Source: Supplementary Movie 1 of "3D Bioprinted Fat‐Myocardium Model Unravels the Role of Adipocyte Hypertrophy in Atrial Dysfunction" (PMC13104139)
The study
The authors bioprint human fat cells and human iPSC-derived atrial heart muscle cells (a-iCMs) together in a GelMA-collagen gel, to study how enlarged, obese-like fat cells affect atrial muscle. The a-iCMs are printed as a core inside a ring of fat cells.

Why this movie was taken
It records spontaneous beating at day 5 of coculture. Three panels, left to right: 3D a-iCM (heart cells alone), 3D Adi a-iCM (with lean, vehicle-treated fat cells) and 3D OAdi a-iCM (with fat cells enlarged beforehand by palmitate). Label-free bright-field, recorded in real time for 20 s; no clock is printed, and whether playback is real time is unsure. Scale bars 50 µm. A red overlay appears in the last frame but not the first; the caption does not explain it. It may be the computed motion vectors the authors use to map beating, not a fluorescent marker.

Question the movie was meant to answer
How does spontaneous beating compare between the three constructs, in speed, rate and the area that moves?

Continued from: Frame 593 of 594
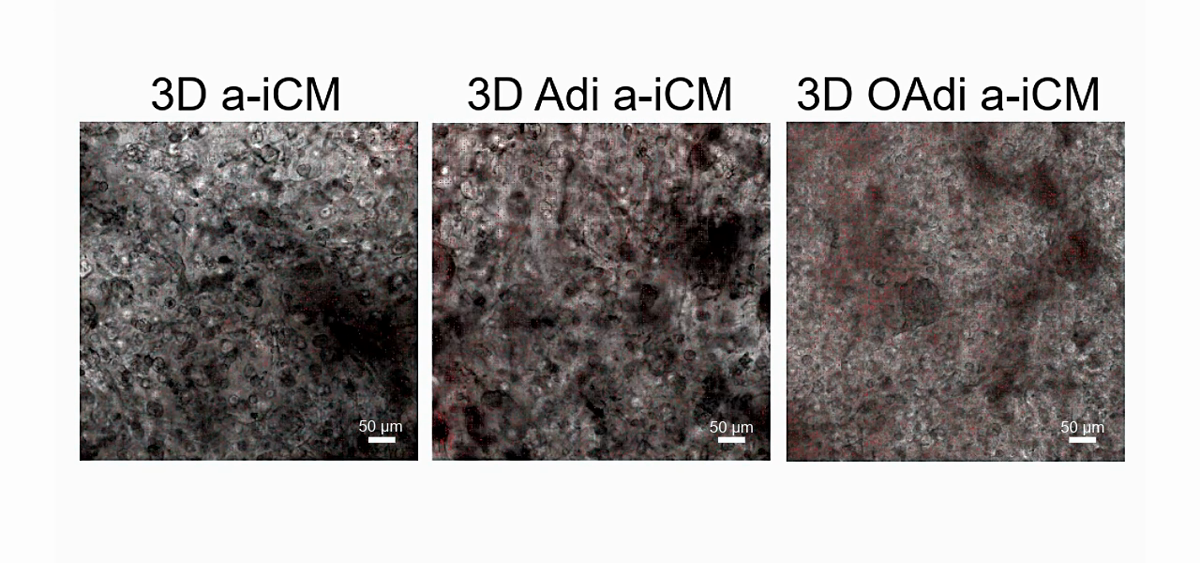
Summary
These are self-paced pieces of engineered atrial muscle. In such cells, pacemaker and calcium-cycling currents generally trigger each beat, gap junctions spread it, and the gel passes on the pull. Bright-field shows none of these directly, but tissue movement shows the beats. Times assume real-time playback, with a new image every 0.1 s.

All three muscles beat throughout. Each bout carries the tissue out and back to the same resting place, so one bout is one beat: shortening, then relaxation. The heart-cell-only muscle was caught shortened at frame 1, rested by 13 and shortened again by 19. The lean-fat muscle shortened by frame 7 and was relaxed by 13. The enlarged-fat muscle, resting early, completed a small, slow beat between 103 and 127 and kept repeating it. Beat size did not fall and resting positions moved by less than 0.4 µm, so 20 s of beating caused no visible rundown or remodelling.

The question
The movie answers this for these three fields. Rate falls in order: about 92 beats per minute for heart cells alone, 68 with lean fat and 49 with enlarged fat.

Speed: averaged over patches about 90 µm wide, the outward stroke peaks near 19, 43 and 9 µm/s, with shifts of about 1.9, 4.2 and 1.2 µm. Coarse sampling makes the speeds lower limits. Enlarged-fat muscle is slowest and lean-fat fastest, although much of the lean-fat movement is whole tissue carried along one axis, which is not a measure of force.

Area: at peak, nearly every patch moves in the first two constructs and about three-quarters in the enlarged-fat one. Overlay marks exaggerate its area at rest through tracking noise.

One field each, with differing texture and perhaps focus, cannot show cause.

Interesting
1. Enlarged-fat muscle beats slowly but evenly here, with no skipped beat, whereas the authors' separate movie of such a construct shows one. In their calcium movie, heart cells given medium from control, lean-fat and enlarged-fat cultures fire about 13, 12 and 10 times per recording, so a secreted signal may slow pacing. I am confident of the order, not of the cause. Repeated constructs, medium swaps and a palmitate carry-over control would test it.

2. In enlarged-fat muscle the upper edge usually moves first, then the lower right and centre, with the aggregate often last, over 0.2 s or more. Conduction at about 0.2 m/s (PMC7511828) would cross the field in about 3 ms. Human epicardial fat secretions slow conduction and lower connexin43 in rat heart cells (PMC9558493); gel pull or separate starting sites could also do it. I am fairly sure of the order. Voltage imaging with pacing, and blebbistatin to remove pull, would separate these.

3. Small clusters move out of step: one beside the dark area in heart-cell-only muscle (415), and a lower-left one in lean-fat muscle that can lag or precede a beat. They could be loosely coupled cells or softer gel. Calcium imaging, connexin staining and local stiffness mapping would distinguish them.

